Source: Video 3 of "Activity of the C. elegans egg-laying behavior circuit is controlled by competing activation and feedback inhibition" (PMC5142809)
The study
The authors record calcium in the cells of the egg-laying circuit (HSN and VC neurons, vulval muscles, uv1 cells) in freely moving adult hermaphrodites, and alter the circuit with mutations, optogenetics and drugs.

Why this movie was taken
It is the basic recording of the vulval muscles, the muscles whose contraction expels eggs, during an egg-laying active state. The worm has no circuit manipulation (lite-1 lin-15 background, about 24 h past late L4) and sits between a coverslip and an agar chunk. The muscles express GCaMP5 (brighter when calcium rises) and mCherry (calcium-independent). False colour shows the GCaMP5/mCherry ratio: blue low, red high. A title card comes first. Large panel: moving worm, contrast enhanced to show the body and laid eggs. Inset, top left: stabilized crop of the vulval muscles. Anterior left, ventral bottom. Text labels mark events. Recordings were made at 20 frames/s; playback speed is not stated, and no clock or scale bar is visible in the frames supplied.

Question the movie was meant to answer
When, where and how strongly does vulval muscle calcium change, and how does this relate to muscle movement and egg release?

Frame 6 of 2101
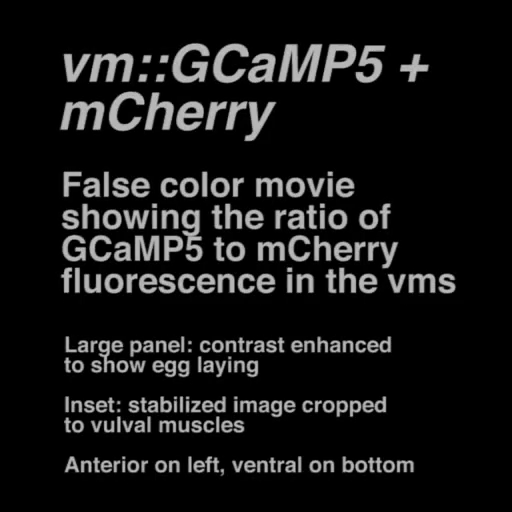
The egg-laying system centres on the vulval muscles, which open the vulva so that eggs held in the uterus can leave. From other work, there are eight main cells, four vm1 and four vm2, arranged in anterior and posterior groups around the slit. Gap junctions link vm1 to vm2, but one account holds that the anterior and posterior groups are not physically connected and share only HSN input onto their vm2 arms (PMC6363226). The HSN and VC neurons synapse mainly onto those arms. HSN releases serotonin and neuropeptides that raise muscle excitability, VC releases acetylcholine, and the uv1 cells inhibit the circuit through tyramine and peptides (PMC5398689). Calcium entering partly through L-type channels triggers contraction. Worms usually stay quiet for about 20 minutes, then lay several eggs in an active state of a few minutes.

The experiment asks whether calcium rises in part of the muscle group or in all of it, and which rises open the vulva and release an egg. GCaMP5 reports calcium in the muscles. Dividing by mCherry, which ignores calcium, corrects for much of the apparent brightness change as the muscles move and shift focus, which matters in a crawling worm. The lite-1 mutation blunts the worm's avoidance of the blue excitation light.

The muscles' present state is still unknown: this frame is only the title card, confirming the ratio in the "vms" and the anterior-left, ventral-down orientation, so it gives no calcium baseline.

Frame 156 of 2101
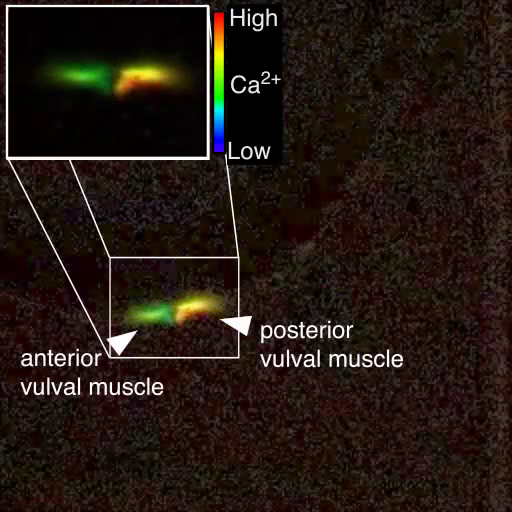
The vulval muscles now appear for the first time, and calcium is uneven between them: the anterior group reads mid-scale, while the posterior group reads higher, highest along its ventral edge and at the end facing the vulva. The two groups lie end to end along the body, with the slit between them, so each could pull its own side of the vulva.

The posterior group may be partway through a local calcium rise that has not spread across the slit. In other recordings of these muscles, such partial activity accompanies weak twitches, whereas egg release goes with strong, coordinated activation of both groups. A steady offset is equally possible: the groups may differ in resting calcium, reporter expression or focus. Only a posterior signal that falls and rises again would favour a twitch.

No egg can be made out, and with no earlier view of the muscles, neither contraction nor a calcium baseline can be judged yet.

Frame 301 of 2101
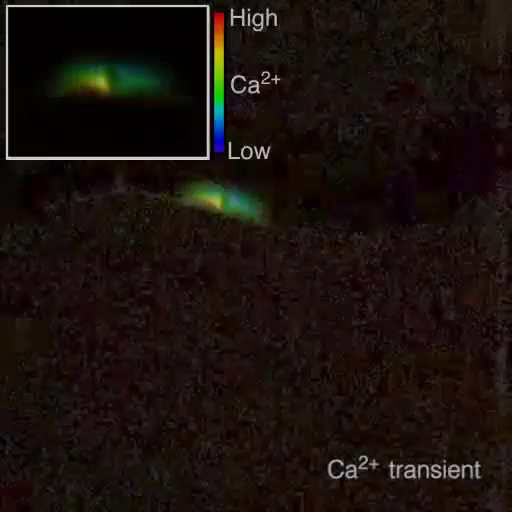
Calcium is now higher in the anterior vulval muscles, mainly at their ventral end beside the slit, while the posterior group is at low or mid-low. This is the opposite of the opening still and weakens the idea of a steady posterior offset in resting calcium or reporter expression, provided both views show the same animal. Each group can apparently be the more active one, so calcium is being raised locally rather than in all the muscles together.

The authors label this a calcium transient, but its rise and duration are not visible: the earlier view was a held still, so its constancy says nothing about stable calcium, and the recording then cuts to a different moment. The whole picture is also fading in, so only the ratio is informative, not the dimness.

Probably excitatory input, or the muscle's own excitability, has activated some anterior cells without recruiting the posterior group. In other recordings most transients involve only vm1 and release no egg (PMC6363226), so vm1 is a fair guess here. No egg is visible, and vulval opening cannot be judged.

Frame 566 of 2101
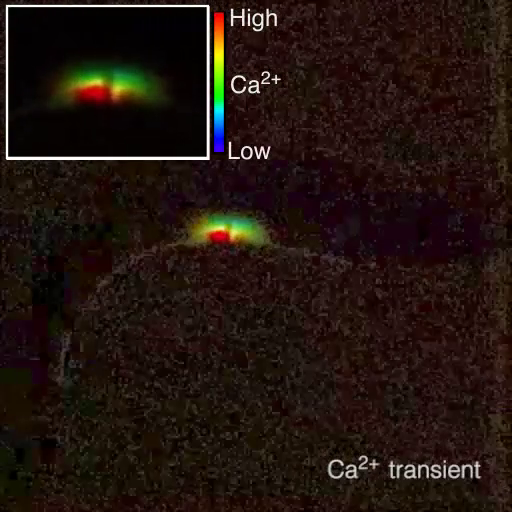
The vulval muscles have finished one local calcium transient, rested, and begun a stronger one. The anterior signal near the slit stays high briefly, then falls until both groups read equally low. This resting level argues against a fixed anterior or posterior offset and supplies the missing baseline. Calcium is now at the top of the scale in the ventral anterior group and raised along the ventral edge of the posterior group, so both sides are recruited, though unequally.

Both transients come when the ventral side is on the inside of a body bend, and the quiet spell spans the swing to the opposite bend. This suggests that locomotion gates the muscles, probably by rhythmic excitatory input or stretch feedback, while rising excitability could explain the larger second response. Two cycles cannot settle this.

The muscle group looks shorter and more arched, consistent with contraction, but bending could also fold it passively. No egg is visible, so this rise is not yet tied to release.

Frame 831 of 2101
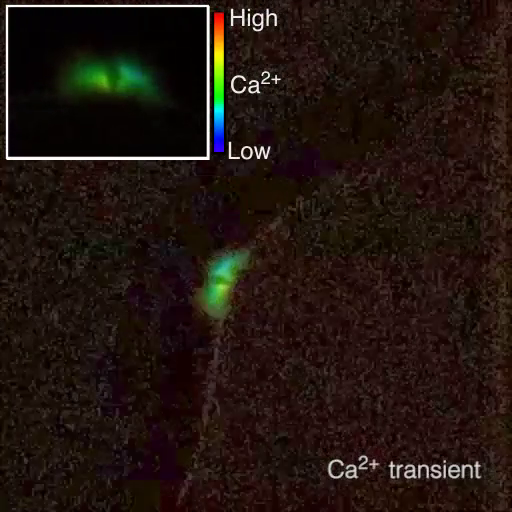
The vulval muscles have relaxed to low calcium, fired a third transient and are now recovering from it. The second transient fades in both groups, and they stay quiet while the ventral side straightens and swings to the outside of the bend. Calcium then rises sharply in the ventral anterior group as the next ventral bend arrives from the anterior. The posterior group follows shortly afterward, its ventral edge by the slit reaching the upper part of the scale while its dorsal part stays low. Both have now fallen to mid-scale or below.

A third match to the ventral bend strengthens the link with locomotion. Calcium is already falling while the vulval region remains ventrally bent, so bending alone does not set its level; a brief phasic input or a response to changing stretch fits better, though neither is shown. The muscles lengthen at rest and shorten again afterward, but bending may contribute.

The posterior response is somewhat weaker than last time, which gives no support to my suggestion of steadily rising excitability. In both transients the anterior ventral cells led and the posterior ventral cells joined late, so recruitment reaches both sides but stays ventral and incomplete. No egg release is visible.

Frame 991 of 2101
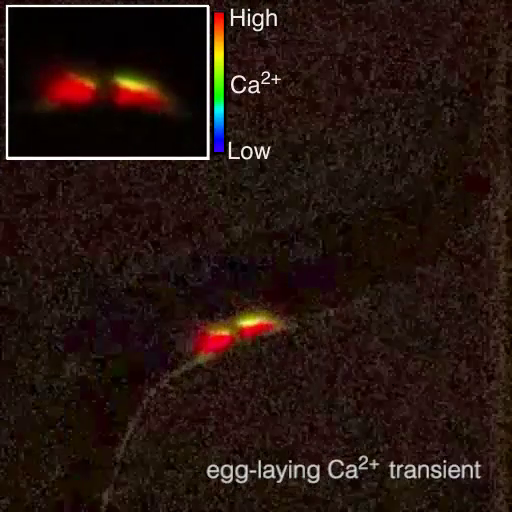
The vulval muscles have switched from partial to full recruitment: after the third transient fades, both groups rest at low calcium and lengthen while the ventral side is on the outside of the bend. As a new ventral bend approaches from the head, the anterior group's ventral end near the slit climbs to the top of the scale first, while the posterior group is still low to mid-scale. The posterior ventral edge catches up within about a dozen frames, and calcium then spreads dorsally in both.

Each group shortens and the gap between them widens. Bending alone would not readily pull them apart, so this is the best evidence yet for contraction drawing the slit open. The authors label it an egg-laying transient, but I see no egg outside yet.

The start looks like the earlier partial transients, with the same anterior lead, but this time the rise does not stop there. The bend seems to time the activity without determining its strength. Probably HSN-raised excitability, VC input or stretch from eggs let activity cross a threshold, with L-type channels amplifying it and vm1-vm2 coupling spreading it within each group. The lower ratio along both dorsal edges may reflect later or weaker activation there or an edge effect of fast movement.

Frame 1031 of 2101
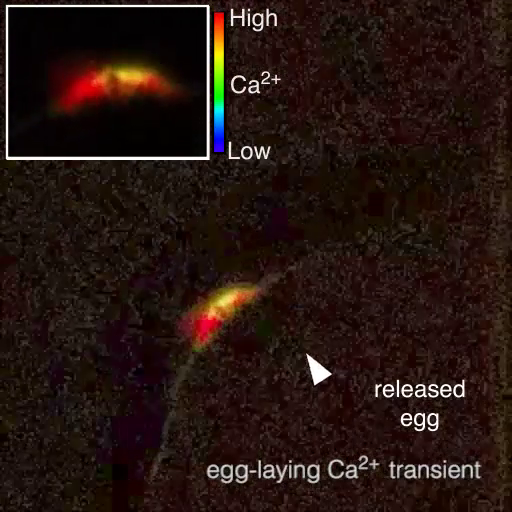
The vulval muscles complete a strong, coordinated contraction and then let go. Calcium spreads through nearly the whole of both groups, including most of the dorsal edges that lagged before, while each group rounds up and the gap across the slit reaches its widest. That favours delayed recruitment over permanently weak dorsal activation. The gap then closes abruptly and both groups lengthen, although the ventral bend persists or deepens, so active contraction explains the opening better than bending does.

The authors' egg marker appears as the gap peaks, and a dark egg-sized body first shows against the agar just outside the vulva as the gap closes. Nothing lay there before, so the egg left at the widest opening or immediately after, which ties full recruitment to release.

The muscles re-extend while the ratio is still at the top of the scale. Probably the egg's exit lets the vulva spring shut, while GCaMP5's slow decay or a saturated scale hides the first fall in calcium. The ratio then drops around the slit and along the posterior dorsal edge, but the anterior group's far end stays high, so recovery is uneven.

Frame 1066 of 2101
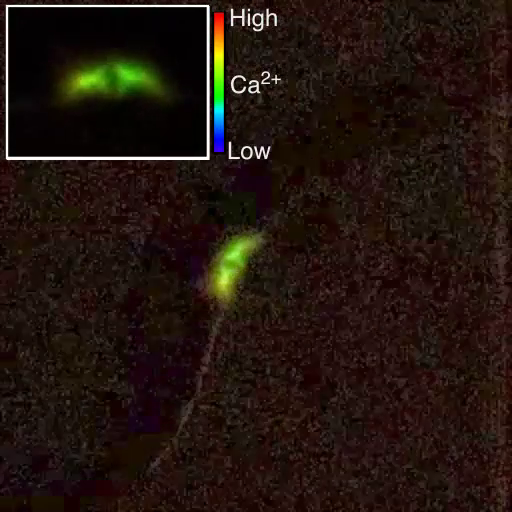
The vulval muscles are clearing the calcium from the egg-laying contraction, and both groups fall smoothly from near the top of the scale to about mid-scale. The posterior group and the cells beside the slit fall first, and the anterior group's far end last, so the anterior bias persists into recovery. Pumping of calcium out of the cytosol, with L-type channels closing as the membrane repolarizes, would produce this decline. Inhibition by uv1 tyramine could contribute, but is not shown.

The slit stays narrow while the ratio drops, which supports my earlier view that the sensor signal outlasts the opening. Both groups nevertheless look about a fifth shorter by the end, as the ventral bend tightens around them. Because calcium is falling, this is probably passive folding rather than a new pull, and it warns that shortening alone does not prove contraction. The egg lies free outside and drops behind the vulva as the worm moves. Calcium also falls while the vulval region remains ventrally bent, again arguing that the bend does not by itself sustain activity. The body ahead of it begins to curve the opposite way. Calcium has not yet reached the low resting level, and no second contraction follows.

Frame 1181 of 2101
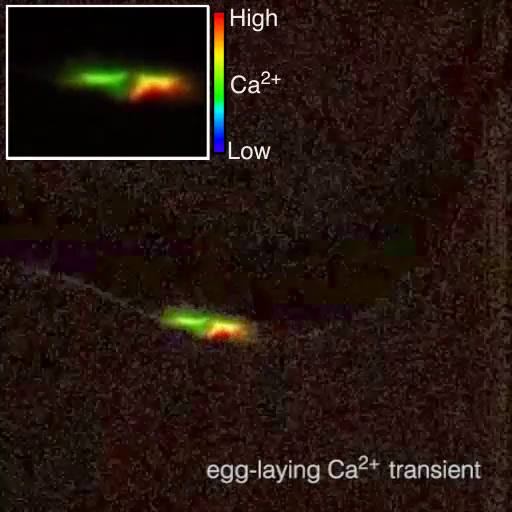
The vulval muscles come out of the first laying contraction and start a second activation, this time from the posterior group. Calcium first evens out and holds in both groups just below mid-scale, lowest beside the slit, while the muscles lengthen and the ventral side swings to the outside of the bend. This plateau, at about 45% of the scale, is well above the 30% or so seen between the earlier transients. Because it has stopped falling, raised excitability or sustained input explains it better than incomplete clearance alone.

The posterior group then brightens and climbs quickly to the top of the scale along its ventral edge near the slit, while the anterior group stays near mid-scale. My anterior bias is therefore a tendency, not a fixed hierarchy, and the two sides can be driven separately.

The rise begins before the vulval region is itself ventrally bent, as the next ventral bend seems to approach from the head. That fits phasic input better than local compression. The authors already call this an egg-laying transient, but the slit is not widely open and no new egg is visible.

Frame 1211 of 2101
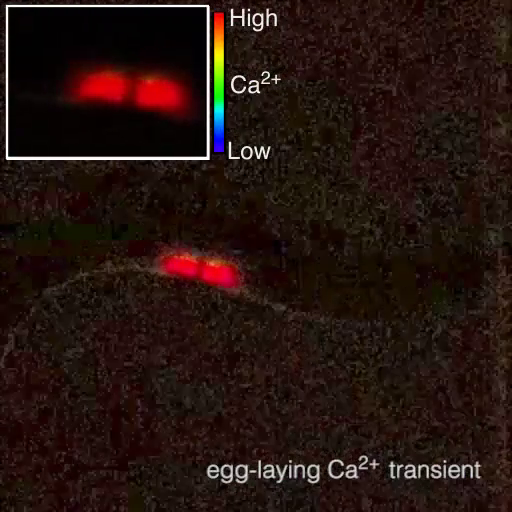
The vulval muscles turn the posterior-led rise into full activation of both groups, their second strong recruitment. The posterior group saturates along its ventral side while the anterior group stays near mid-scale, then the anterior group's ventral part jumps almost at once to the top. Calcium fills the dorsal edges more gradually, with the posterior dorsal edge last. This repeats the earlier ventral-to-dorsal order and favours delayed recruitment, perhaps of vm1 before vm2. Other recordings that resolve the cells find vm1 active alone or together with vm2, never vm2 alone (PMC6363226), but the cells cannot be resolved here.

Such an abrupt jump suggests a threshold being crossed in the anterior group. Since the two groups are reported not to be physically connected (PMC6363226), shared HSN or VC input, or tension passed across the slit, is a likelier trigger than current spreading directly; L-type channels and vm1-vm2 coupling could then amplify it within the group. The anterior group catches up while the ventral bend is still arriving from the head, so deep local bending is not needed to start it.

Both groups then thicken, with little shortening, and a distinct gap begins to appear between them, consistent with contraction beginning to open the vulva. No new egg is visible yet, and the saturated scale prevents comparing this peak with the first.

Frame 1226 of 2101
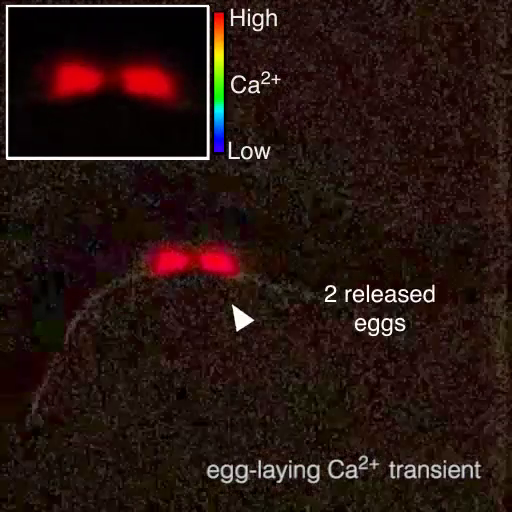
The vulval muscles now turn their shared calcium rise into a wide opening of the vulva. The last lower-calcium patch, on the posterior group's dorsal edge, fills in, so recruitment looks complete. The two groups then draw steadily apart, their facing ends tapering toward a faint bridge across the slit. Both groups were already near the top of the scale before most of this separation, as expected if calcium drives the force that pulls the lips apart.

The ventral bend reaches the vulva during the opening. Bending should crowd the groups together, so their separation again points to active contraction, although the bend might help squeeze the uterus.

The authors' label counts two released eggs, but only one arrowhead points beside the vulva near the widest gap. No egg can yet be made out on the agar below the slit, so release is imminent or just beginning, and the label does not settle whether both eggs leave in this contraction. Unlike after the first release, the vulva has not yet visibly closed.

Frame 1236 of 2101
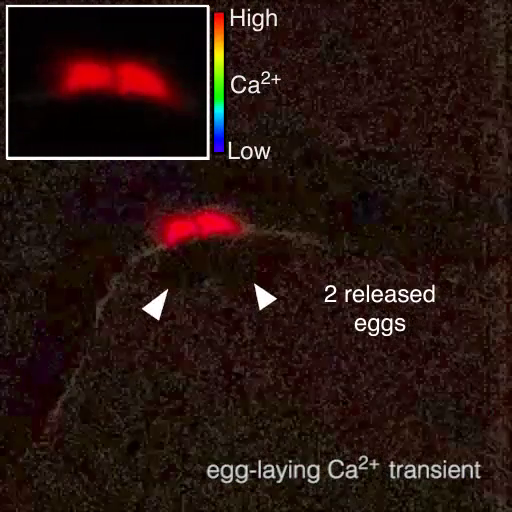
The vulval muscles pass two eggs and let the vulva close after this second strong contraction, while their calcium still reads maximal. A dark egg-sized body appears outside the slit while the gap is still wide, and a second lies beside it once the gap has collapsed to a narrow seam a few frames later. The authors add their second marker at the same moment. One opening can therefore pass two eggs in quick succession.

Both groups remain at the top of the scale as the slit shuts. As after the first release, closure precedes any visible calcium fall, consistent with slow GCaMP5 decay or a saturated scale hiding early clearance.

This closure differs in one way: the groups shift toward each other with little obvious lengthening. Muscle relaxation may be incomplete, with elastic recoil of the vulval lips after egg passage, or crowding by the continuing ventral bend, bringing the edges together.

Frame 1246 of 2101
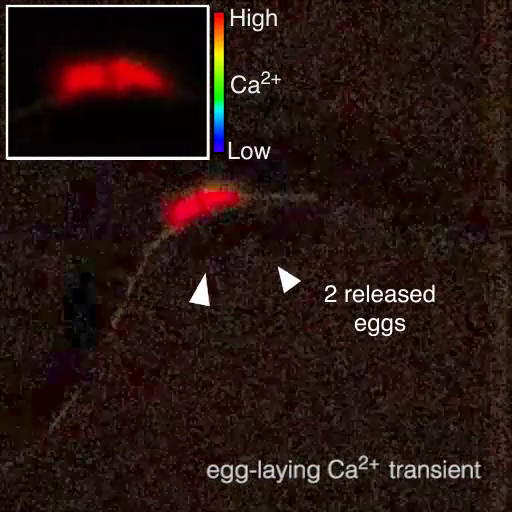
The vulval muscles keep the vulva closed after the two-egg contraction while calcium stays near the top of the scale. The slit remains a narrow seam and does not reopen, so the closure was no brief flicker, and the high sensor signal again outlasts the opening. Neither group clearly lengthens, so residual tension remains possible.

A thin lower-calcium fringe now appears along the posterior group's dorsal edge. This edge also fell early after the first release, and it filled last this time. Perhaps those cells are recruited more weakly or clear calcium faster, though the fringe is small and an edge artefact of movement could mimic it.

The two dark eggs and the authors' markers shift toward the tail relative to the vulva, so the eggs now lie free on the agar while the worm crawls forward, and release is complete. The vulval region remains ventrally bent, so that posture alone does not keep the slit open.

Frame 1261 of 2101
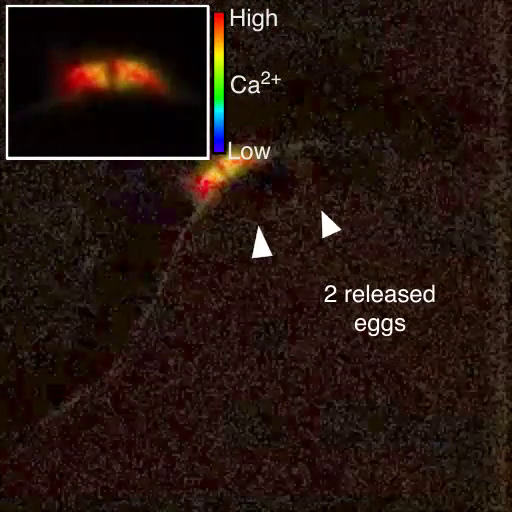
The vulval muscles have begun clearing the calcium left from the two-egg contraction. Both groups hold near the top of the scale briefly, then the posterior group's dorsal edge falls first, and the drop spreads to the cells on both sides of the slit. The outer ends stay highest, especially the anterior group's far end. This is the same order as after the first release, and the dorsal fringe I noted earlier now looks like the leading edge of a real decline rather than an artefact.

The repeated pattern suggests regional differences in recruitment or clearance. Perhaps thinner regions near the slit clear faster, or the outer ends peaked further above the saturated scale.

The slit stays a narrow seam and neither group clearly lengthens, so most of the mechanical closure preceded this fall, again as expected if the sensor lags contraction. The vulval region remains ventrally bent, so the bend does not hold calcium up. The egg markers fall farther behind the vulva, consistent with eggs left behind as the worm crawls on.

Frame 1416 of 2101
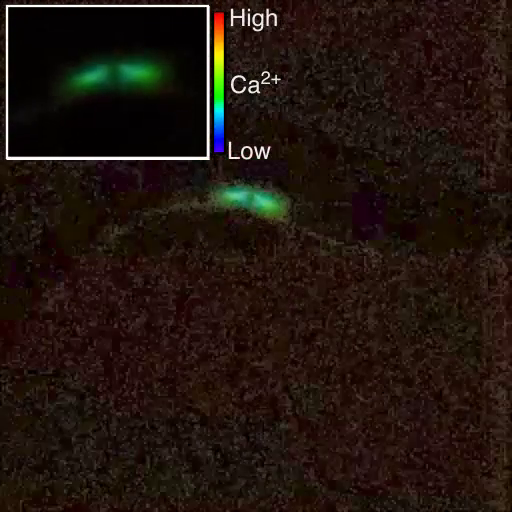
The vulval muscles clear the calcium from the two-egg contraction, then settle at a resting level only slightly raised. Both groups fall together through mid-scale, losing the earlier anterior excess, then level off at about a third of the scale, lowest beside the slit. The fast early fall fits calcium pumping and closing L-type channels, blurred by GCaMP5's own decay. The muscles become slimmer and the slit stays narrow, consistent with residual tension easing.

This plateau is clearly lower than the one after the first release, which stayed near 45% of the scale, and the posterior group is a little above its rest before any egg. Because it holds steady, incomplete clearance does not explain it well; a sustained influence such as HSN modulation or stretch from remaining eggs may persist but is weaker now.

The worm also changes direction. It backs up briefly, so the two eggs pass from behind the vulva to ahead of it, then moves forward again until they lie beneath it. A gentle ventral bend is at the vulva once more, yet no clear transient has begun. Such a bend is therefore not sufficient at this moment, although a response could still follow. No further egg is marked.

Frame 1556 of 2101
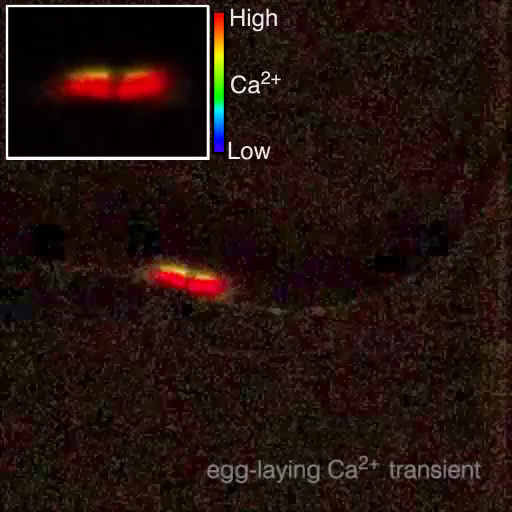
The vulval muscles skip one ventral bend, then build a third full activation, again led by the posterior group. The worm backs up again, so the gentle ventral bend passes headward over the vulva and the two laid eggs are left ahead of it; calcium stays at its slightly raised rest, so no delayed response follows. Both groups then rise slightly, and the posterior climbs to the top of the scale near the slit. The anterior lags at mid-scale for some 45 frames before its ventral part also saturates. The opening still matches the middle of this lag, so the uneven calcium it showed was a laying contraction being built, not an isolated twitch.

The posterior rise occurs while the ventral side is on the outside of a bend, and the anterior joins as the worm crawls forward and that bend moves tailward. This weakens strict gating by local ventral bending. Stretch, or HSN or VC input, could start activity locally, with shared input later recruiting the other side.

Both dorsal edges again trail, supporting ventral-to-dorsal recruitment. The groups thicken without clear shortening, and the slit remains narrow. The authors call this an egg-laying transient, yet no new egg is marked or visible; the dark bodies coming back toward the vulva are probably the two eggs laid before.

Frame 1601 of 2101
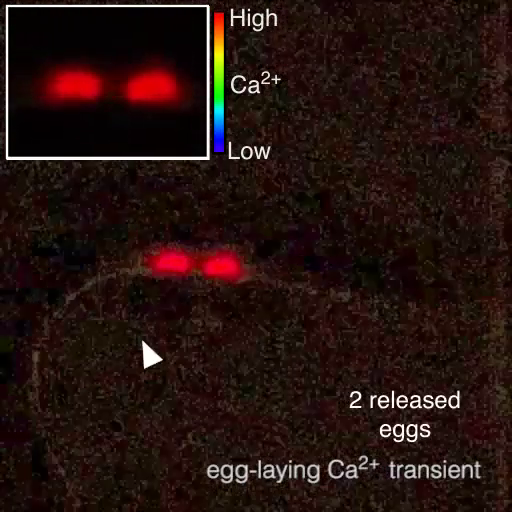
The vulval muscles complete their third full recruitment and open the vulva twice during one sustained calcium rise. Their lagging dorsal edges fill first, again ventral to dorsal, and the groups pull apart into a clear gap. The gap then narrows, before both groups shorten a little into rounded masses and part again, more widely. Calcium stays near the top of the scale throughout, so GCaMP5 does not resolve the two mechanical cycles; slow decay or a saturated scale could hide a brief dip.

Two dark eggs lie below the vulva throughout, but they were already there before the slit opened and are probably the pair laid earlier, which the worm is crawling over again. No additional egg appears after the first opening, so that opening probably released none; the force may have been too small or no egg was in place. The authors' label counts two released eggs only at the second opening, with a single arrowhead so far.

The first opening begins before the ventral bend fully reaches the vulva, and the second comes as that bend deepens just ahead of it. Local bending is therefore not needed to open the slit, though it may help the later, productive push by squeezing the uterus.

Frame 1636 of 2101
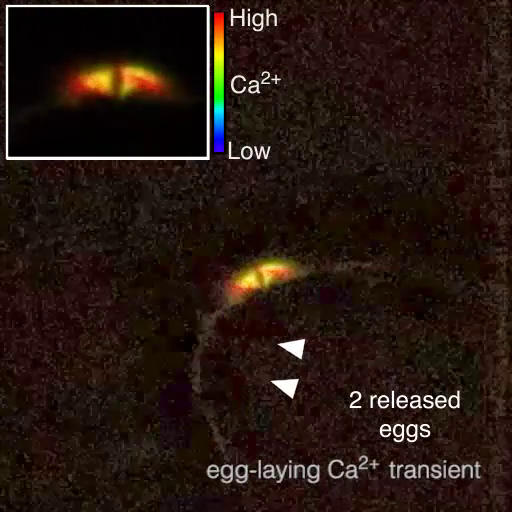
The vulval muscles end their third laying contraction: the slit snaps shut first, and their calcium begins to clear only afterward. Both groups extend from rounded masses into tapered wedges meeting at a seam while the ratio is still maximal. This closure-before-decline order now holds for all three contractions, as expected if a slow sensor or saturated scale hides early clearance.

New dark bodies join the two older eggs as the second opening peaks and closes, one of them lying ahead of the vulva, and the authors add their second arrowhead as the slit shuts. Both new eggs therefore probably left through the second opening, as two did in the previous contraction, rather than one through each. The crowding of old and new eggs leaves their individual exit times uncertain.

Calcium then falls first along the dorsal edges and beside the slit, while the outer ends and posterior ventral part lag. The dorsal regions, last to fill, again fall early, so they may be activated more weakly or briefly. The ventral bend moves onto the vulva during this decline, showing again that bending does not sustain activity. The markers shift tailward relative to the vulva, consistent with free eggs.

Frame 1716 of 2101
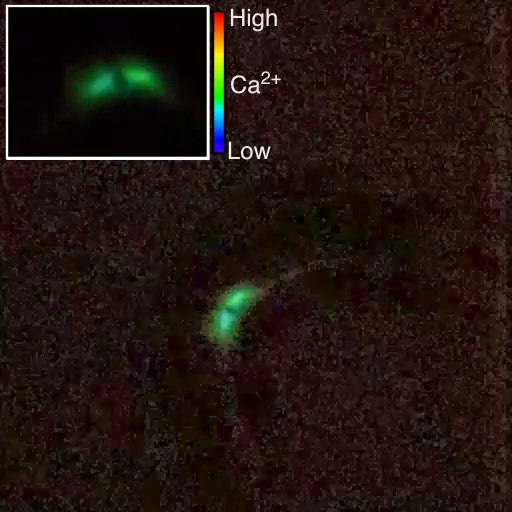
The vulval muscles clear the calcium from their third laying contraction without firing again. The last excess, at the anterior group's far end, fades early. Both groups then fall together, quickly to mid-scale and more slowly into the lower-middle range, lowest beside the slit, and the anterior group ends slightly below the posterior. This fits calcium being pumped out after the L-type channels close, smoothed by GCaMP5's own decay.

The ventral bend persists and tightens at the vulva during this fall, yet the slit stays narrow. Bending therefore neither holds calcium up nor reopens the vulva here; the muscles may be refractory, or the release of two eggs may have reduced stretch, though neither is shown. The groups arch more sharply as calcium drops, so some of the folding I earlier considered contraction was probably passive.

Calcium has already passed below the plateau that followed the first release and is near the lower one that followed the second. It has not yet levelled off, so whether the active state continues is unclear.

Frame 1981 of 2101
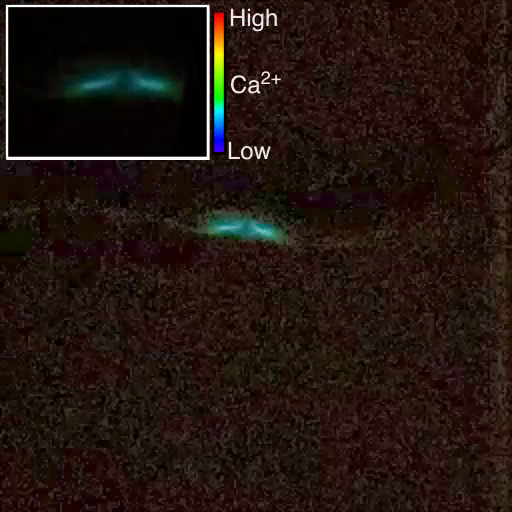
The vulval muscles finish clearing calcium from the third laying contraction and stay quiet. Both groups fall quickly to a low, nearly equal level, then sink only slightly further, with no renewed rise. As the body straightens they become long and slender, and the slit stays closed, consistent with relaxation.

The worm keeps shuttling over its eggs, backing up, crawling forward and backing up again, and the ventral side passes through another clear bend, tight at the vulva, without a transient. A ventral bend is therefore permissive at most: before the first egg such bends accompanied transients, but now the muscles are probably less excitable.

Resting calcium has stepped down with each contraction, from about 45% of the scale after the first to a third after the second and just under 30% now, about the level before any egg or slightly below. The raised level was therefore not a permanent shift in baseline. HSN or VC drive may have waned, fewer stored eggs may stretch the vulva less, or uv1 tyramine may be inhibiting the circuit; none is shown. This quiet could be the end of the active state or only a pause within it.

